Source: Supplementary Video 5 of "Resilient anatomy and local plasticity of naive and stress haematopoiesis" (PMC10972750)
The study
The authors develop antibody stains to map blood stem cells, progenitors and their maturing progeny in whole-mounted mouse bones, in normal conditions and after insults. They also film sorted cells in culture to ask whether the spacing of cells seen in the marrow could come from the cells' own behaviour.

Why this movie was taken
It is one of a set in which different stem and progenitor cell types are filmed in culture outside the marrow. This one shows a granulocyte progenitor (GP), a committed precursor of neutrophils, purified by FACS from mouse bone marrow and plated in a microplate well in medium with serum and the cytokines SCF, LIF, IL-3 and IL-6. Cells settled for about 12 h before widefield imaging, one image every 15 min. Single panel; the cell appears green on a dark background, but the text does not say what gives the green signal. The printed clock runs from 0 to 7 h 30 min over 31 frames. Scale bar 20 µm.

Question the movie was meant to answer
What does a single cultured granulocyte progenitor do over several hours, and how are it and any progeny positioned over time?

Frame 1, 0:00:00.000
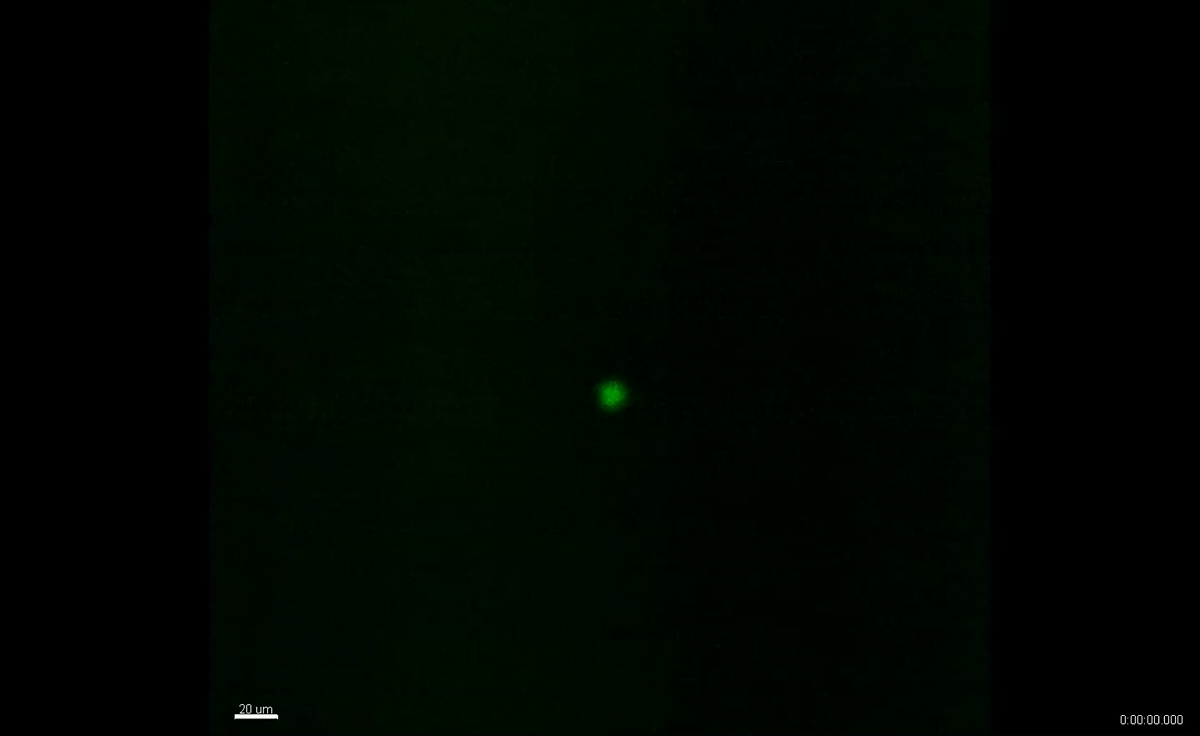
A granulocyte progenitor is a committed marrow cell that divides several times before its descendants mature into neutrophils. Here it has been taken out of the marrow, so stroma, vessels and neighbouring blood cells no longer constrain it. SCF and IL-3, acting through Kit and the IL-3 receptor, are known to support survival and cycling of early myeloid cells, with IL-6 and LIF adding gp130 signalling. In marrow, dividing granulocyte progenitors can form local clusters, which could arise because daughters stay where they are born or because the tissue holds them together. Filming a lone cell tests the first idea: if it divides, do the daughters stay in contact or crawl apart on their own?

At the start the progenitor is single and isolated, with no other labelled cell in the field, so any later neighbour in view would probably be its progeny unless one enters from outside. It is compact and round, roughly 13–15 µm across including widefield blur, with no clear leading edge or trailing tail. That fits a weakly attached, unpolarised cell, but rounding before mitosis looks similar, and one frame cannot separate them. The signal fills the cell without resolving a nucleus, so its cycle stage is unknown.

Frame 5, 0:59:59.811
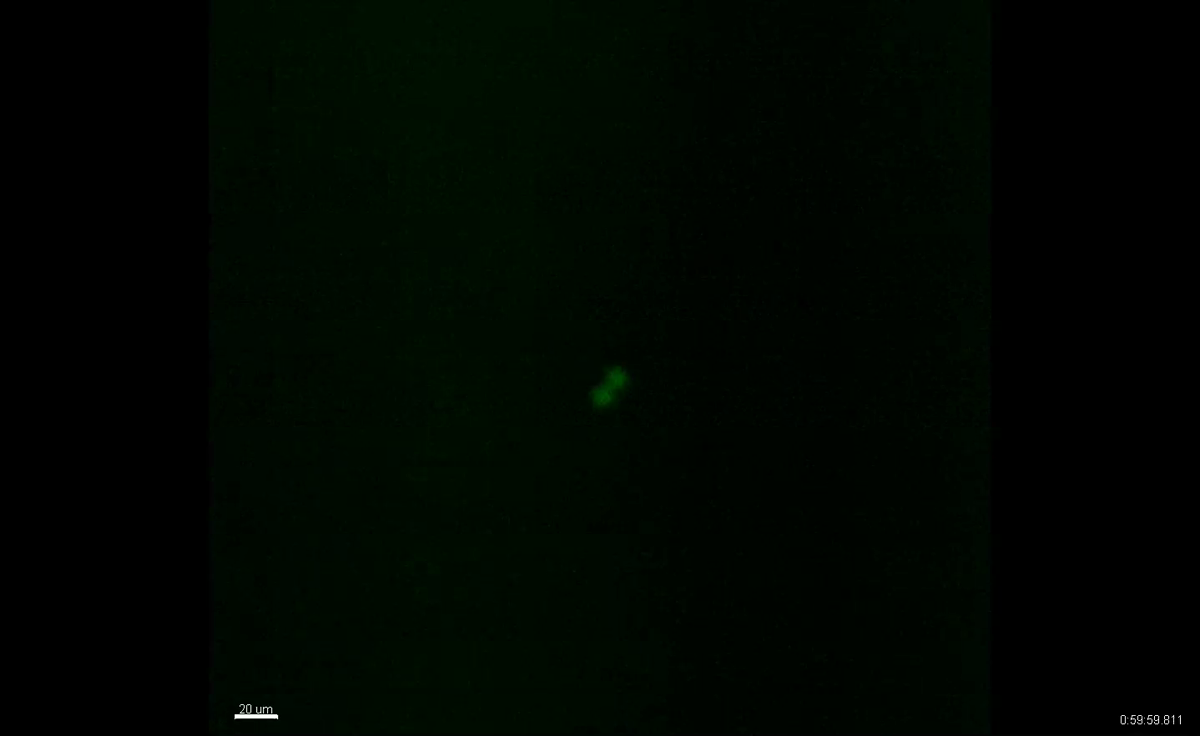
The progenitor has divided, and its two daughters stay together where they were born. Within the first 15 min the round cell became a two-lobed body, and over the next 45 min the lobes draw slightly apart: their centres go from about 8–9 to 10 µm and the waist between them deepens. That is what finishing cytokinesis would look like, as the furrow narrows and two similar daughters round up. Such a fast split suggests the starting cell was already in mitosis, so its roundness was probably mitotic rounding. A spindle would have separated the chromosomes and an actomyosin ring pinched the cell, though neither is labelled.

The summed signal falls by almost half during the split, then recovers a little. Two thinner cells would spread the signal more than remove it, so a focus change probably contributes; steady bleaching fits poorly.

Between 15 and 30 min the pair turns by roughly 25–30°, one daughter moving about 5 µm and its sister about 1 µm, and then holds nearly still; neither crawls off. They may still share a midbody bridge, which in other cells can persist for an hour or more, or adhere to each other; blur hides the junction. Contact this early therefore does not yet show lasting cohesion.

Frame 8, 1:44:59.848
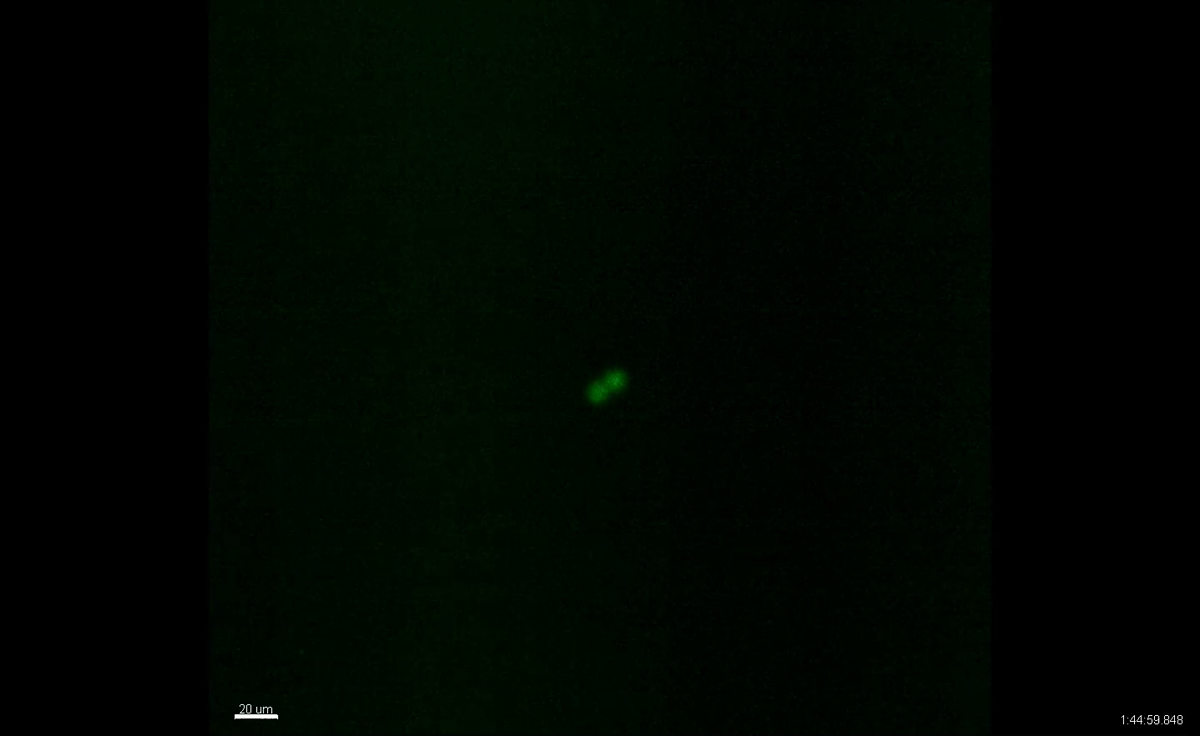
The two daughters remain a touching pair 1 h 45 min into the movie, at least 1.5 h after they became two lobes. One daughter swings about 3 µm around its nearly stationary sister, turning the pair's axis by roughly 20°, mostly in the last half hour. Their centres stay about 10–11 µm apart, so this is movement around the contact with no separation. Weak cortical activity or a gentle push from the medium could turn a loosely attached pair; neither cell shows a leading edge or uropod that would indicate directed crawling.

Staying joined while pivoting implies some physical link or stickiness, though a persistent midbody and surface adhesion molecules remain equally possible.

Both daughters brighten together and their outlines become rounder. They may be rounding up and thickening, but a shared focus shift would look the same, so this is not evidence of new reporter synthesis. The rise shows that bleaching is not dominating the signal.

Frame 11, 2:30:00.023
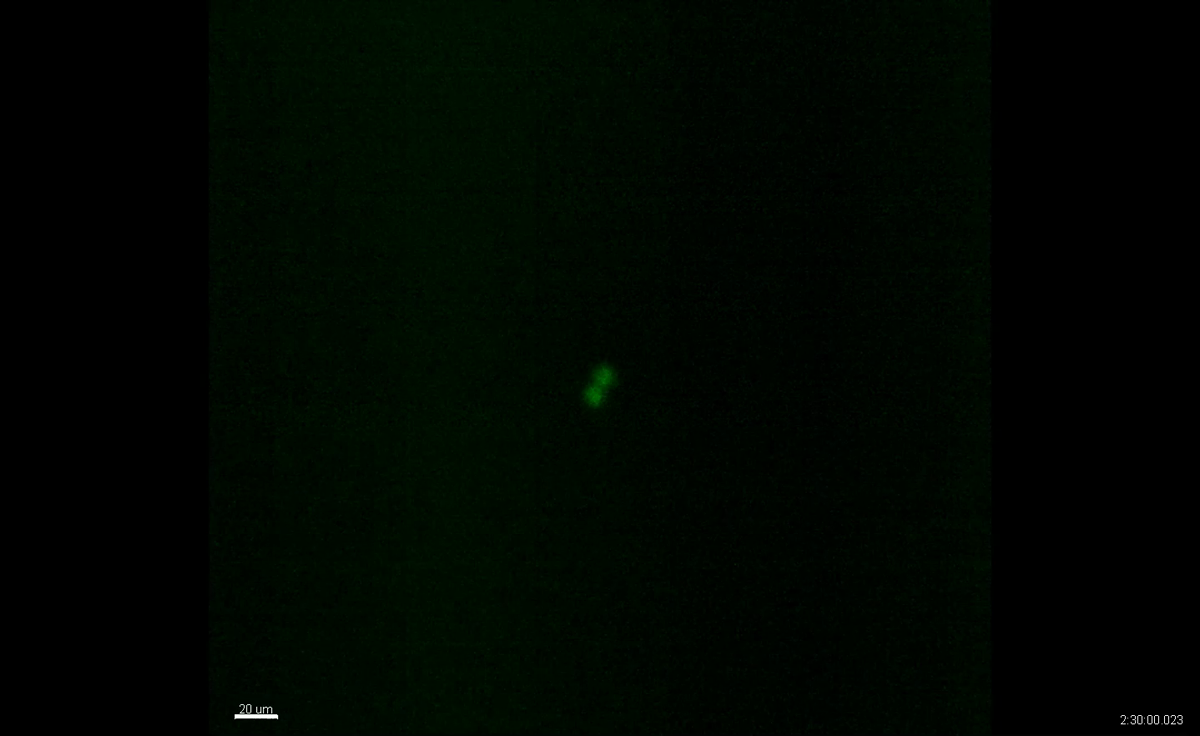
The daughters are still a touching pair at least 2 h 15 min after they became two lobes, and their contact behaves like a swivel. They hold almost still at first, then shift together by about 2 µm, which could be passive drift. In the last 15 min one daughter swings roughly 5 µm around its nearly stationary sister, turning the pair's axis by about 25–30° while their centres stay 10–11 µm apart.

One cell moving while the other stays put suggests uneven anchoring to the well, with brief cortical activity or medium flow pushing the looser cell. Both remain compact and the net motion is slow; mature neutrophils crawl at several µm per minute on adhesive surfaces. These immature cells therefore probably lack sustained polarised motility here, which alone would help keep siblings together, alongside adhesion or a remaining midbody.

Both daughters dim slightly again, so their earlier brightening fits a passing shape or focus change better than reporter synthesis.

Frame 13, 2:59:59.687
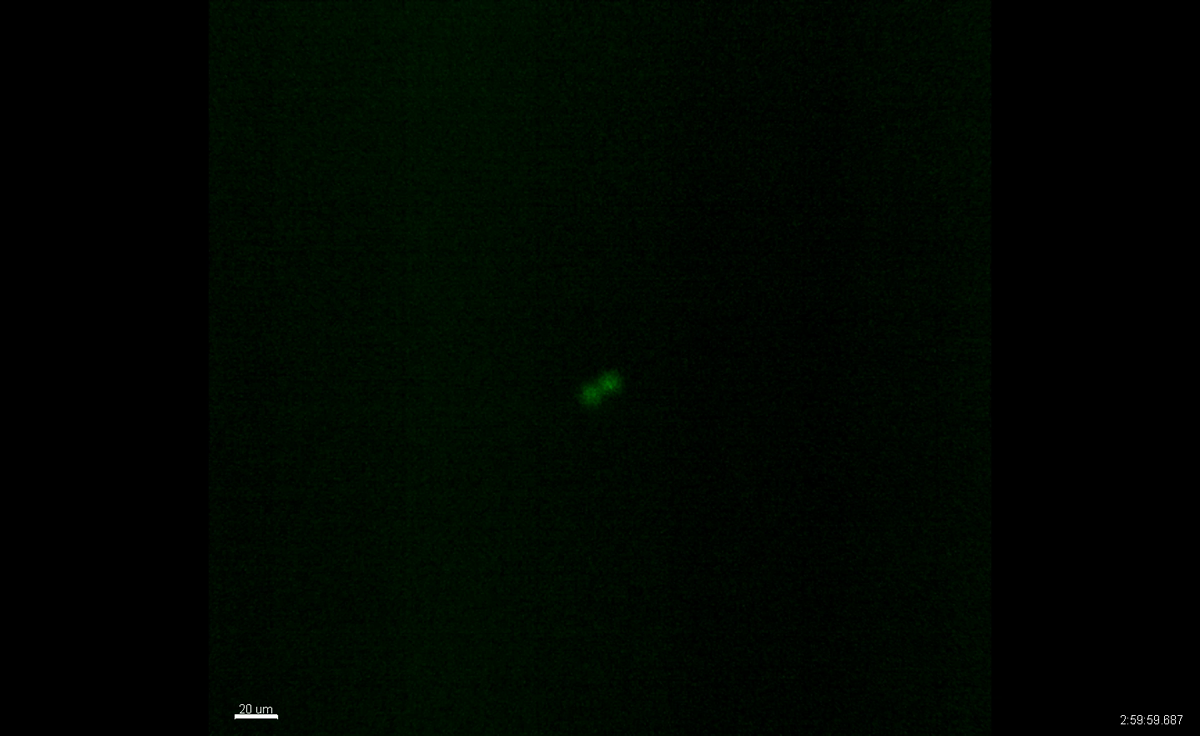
The daughters remain joined while their axis turns again, at least 2 h 45 min after they became two lobes. The axis rotates by about 30° in total, mostly in the last 15 min, while the centres stay about 10–11 µm apart. Repeated turning at constant spacing fits two weakly attached cells that roll or pivot through a durable contact, driven by cortical activity or fluid movement. A remaining midbody is still possible: abscission takes about 2–3 h in attached fibroblasts and stalls in detached ones (PMC5823655), and these blood cells are only loosely attached. Surface adhesion would also explain the link.

The pair first shifts together by about 3 µm, then largely returns. Such a shared back-and-forth could be stage or medium movement, so it is poor evidence of migration. Over the half hour one cell moves about 4 µm and its sister between 1 and 2 µm, which still fits one daughter being anchored more firmly, though shared drift makes the true pivot uncertain. The changing angle between them does not depend on that drift. Neither daughter shows sustained polarisation or moves away from its sister.

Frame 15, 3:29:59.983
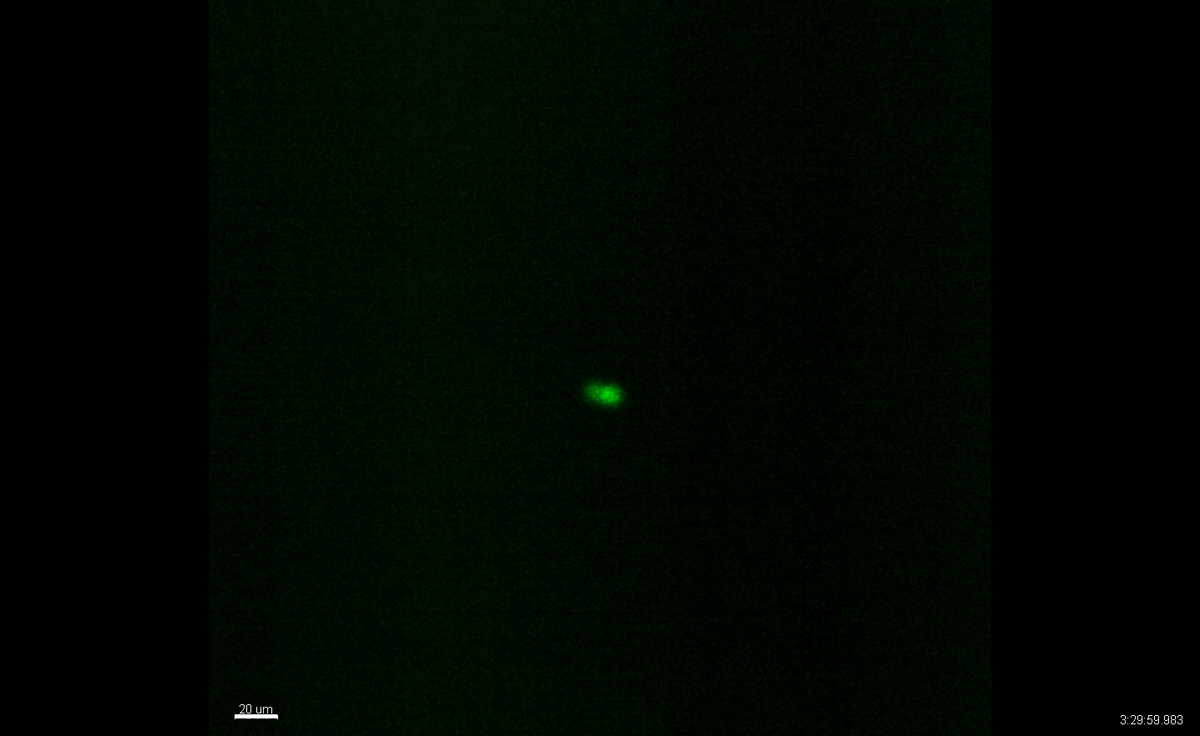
One daughter rolls around its stationary sister and ends closer to it or partly overlapping it, with the pair still joined at least 3 h 15 min after they became two lobes. At first they only shift together by about 3 µm, with centres about 11 µm apart. In the last 15 min one daughter travels 7–8 µm while its sister stays within about 1 µm of its place; the axis turns by about 40°, the spacing falls to roughly 7–8 µm and the waist disappears. Exchanged positions would need both cells to move far, so a pivot around one better-anchored cell is the simpler reading.

The travelling daughter roughly doubles in brightness while the pivot cell changes much less. It may have rolled partly above its sister, shortening the distance seen from below or above and changing its depth, or it may have rounded up and thickened; a focus change could contribute. Stronger adhesion drawing both cells together would explain the spacing but less easily the one-sided brightening. The spacing is therefore not fixed, as earlier frames suggested.

A flexible contact explains this better than a rigid link, but a midbody could still coexist with adhesion. The daughters show no sign of dispersing.

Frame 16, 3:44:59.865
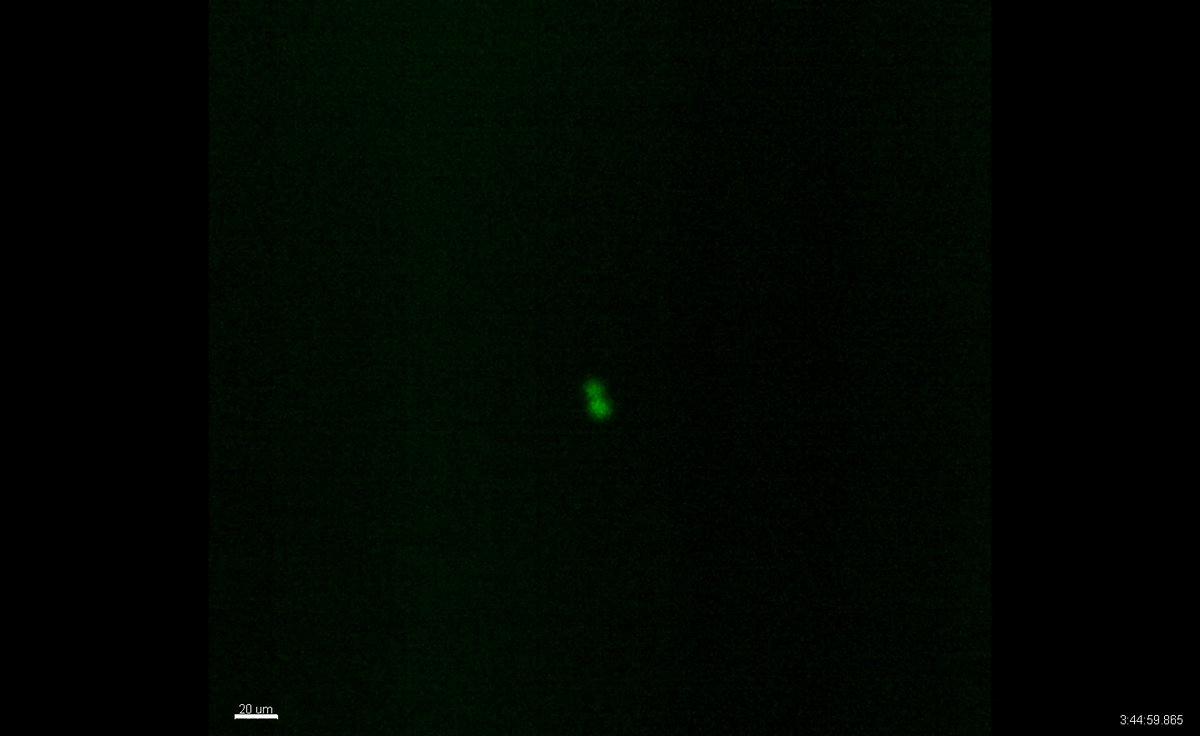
The daughters roll around each other again without separating, at least 3 h 30 min after they became two lobes. The dimmer daughter stays within about 1 µm of its place while its brighter sister swings 7–8 µm further around it in the same direction, turning the pair's axis by roughly 60° in 15 min, the largest turn so far. The same cell is the pivot as in the previous 15 min, by both position and brightness, which suggests it grips the well more firmly.

Their centres move back out to about 9 µm and a waist begins to reappear, so the closest packing was brief. That weakens the idea that stronger adhesion was flattening them together. A temporary tilt, with one cell partly above the other, fits better, especially as the brighter daughter dims as the pair opens out, although a focus change could contribute.

The contact therefore allows large rotations yet still holds. Weak surface adhesion would probably behave this way, perhaps with a flexible midbody remnant, and cortical activity or fluid motion could supply the push. Neither cell shows a crawling shape.

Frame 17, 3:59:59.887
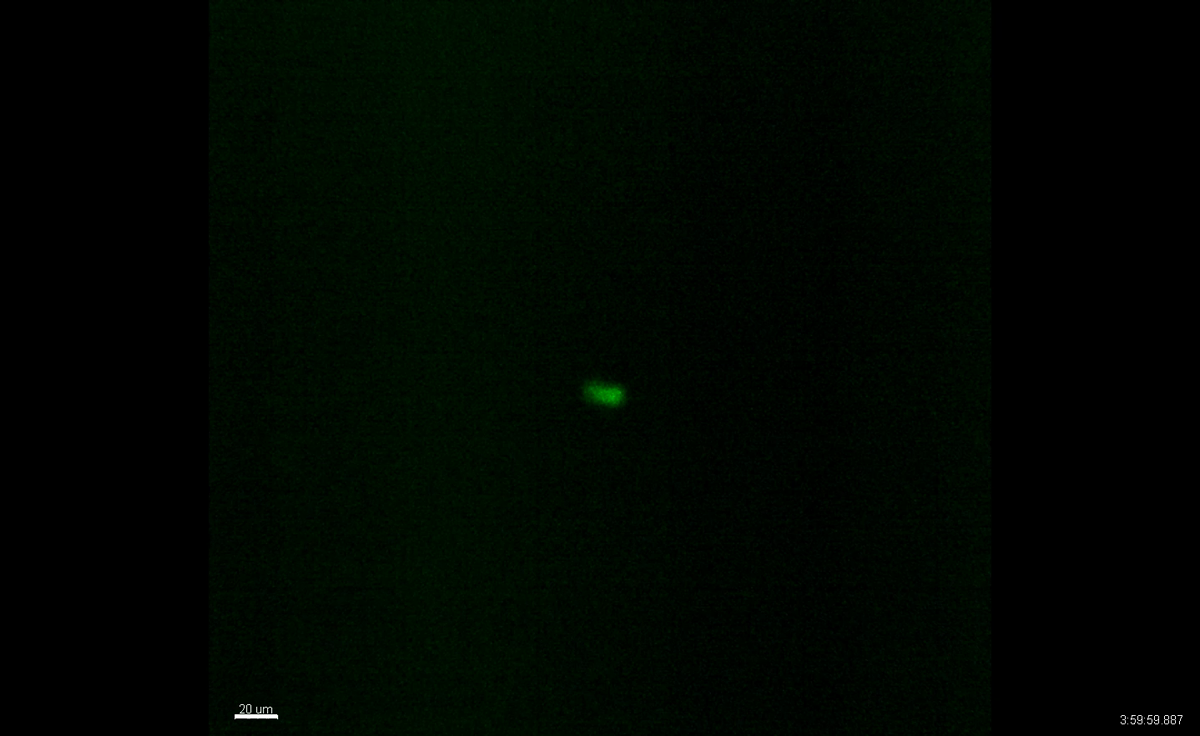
The travelling daughter swings back, undoing the last turn, and the pair still does not separate at least 3 h 45 min after they became two lobes. The dimmer daughter again moves 2 µm or less, while its brighter sister swings 8–9 µm in the reverse direction, turning the axis by roughly 60°. The pair's axis is again what it was half an hour ago, and the brighter cell lies within about 2 µm of where it lay then. The mobile cell is therefore rocking about an anchored sister rather than circling steadily. The same cell acting as the pivot three times in a row supports a firmer grip on the well, since shared drift would have carried both.

The waist has filled in and the centres draw in to about 8 µm, while the pair is almost as long as before. This resembles the close arrangement seen half an hour ago, so the brighter daughter has probably rolled partly over the edge of its sister again. A broader, flatter contact would look similar, and blur could hide the cleft. Whether the cells' own cortical activity or fluid motion drives the rocking remains unresolved; neither daughter shows a crawling shape.

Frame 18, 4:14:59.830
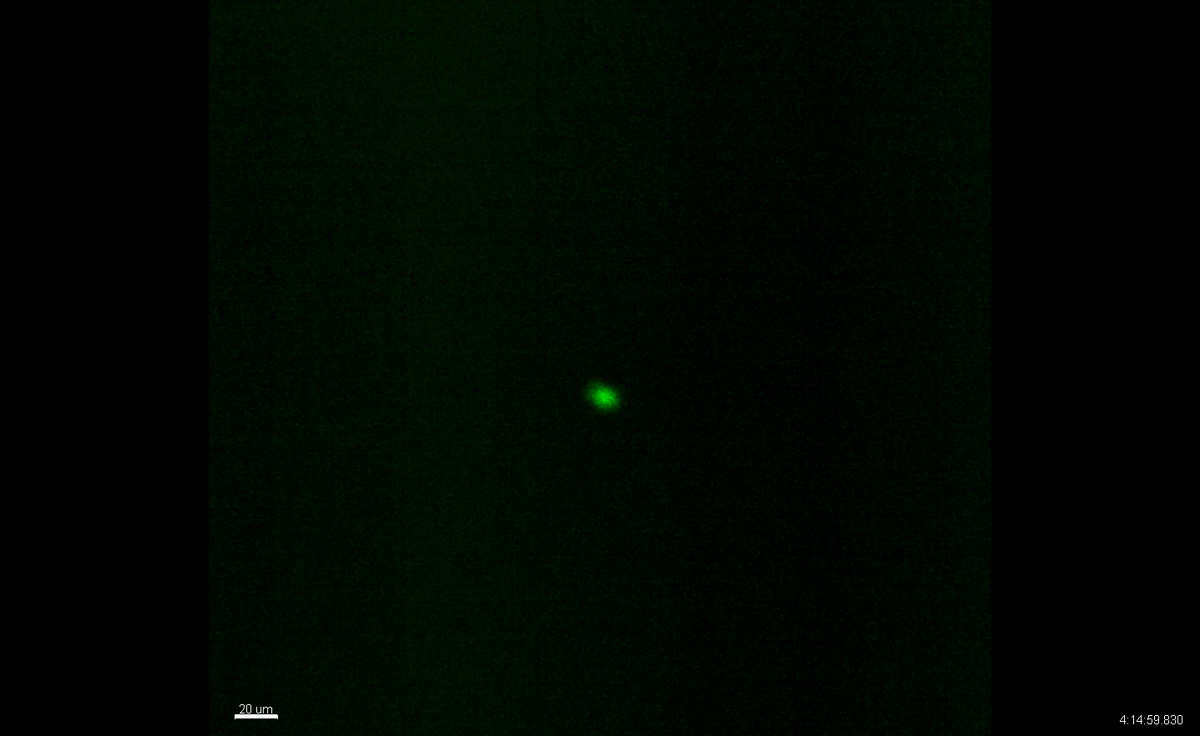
The daughters have packed into one compact body, at least 4 h after they became two lobes. Since no labelled cell has appeared elsewhere in the field, both are probably still in it. In 15 min the pair shortens from about 21 to 18 µm, the two lobes merge into a single brightness peak with a fainter shoulder toward the pivot cell's former place, and the long axis turns by only about 15°, while the pair's centre moves only 1–2 µm.

The mobile daughter has probably rolled further over its anchored sister, so their signals add where they overlap. This continues the partial overlap of the last frame, so tilting gains ground over a flatter contact. Adhesion drawing the cells together and thickening them, or a focus change, could contribute. Furrow regression into one binucleate cell is less likely so long after division, but cannot be excluded here; reappearing lobes would argue against it. The daughters can no longer be separated clearly, and nothing suggests dispersal.

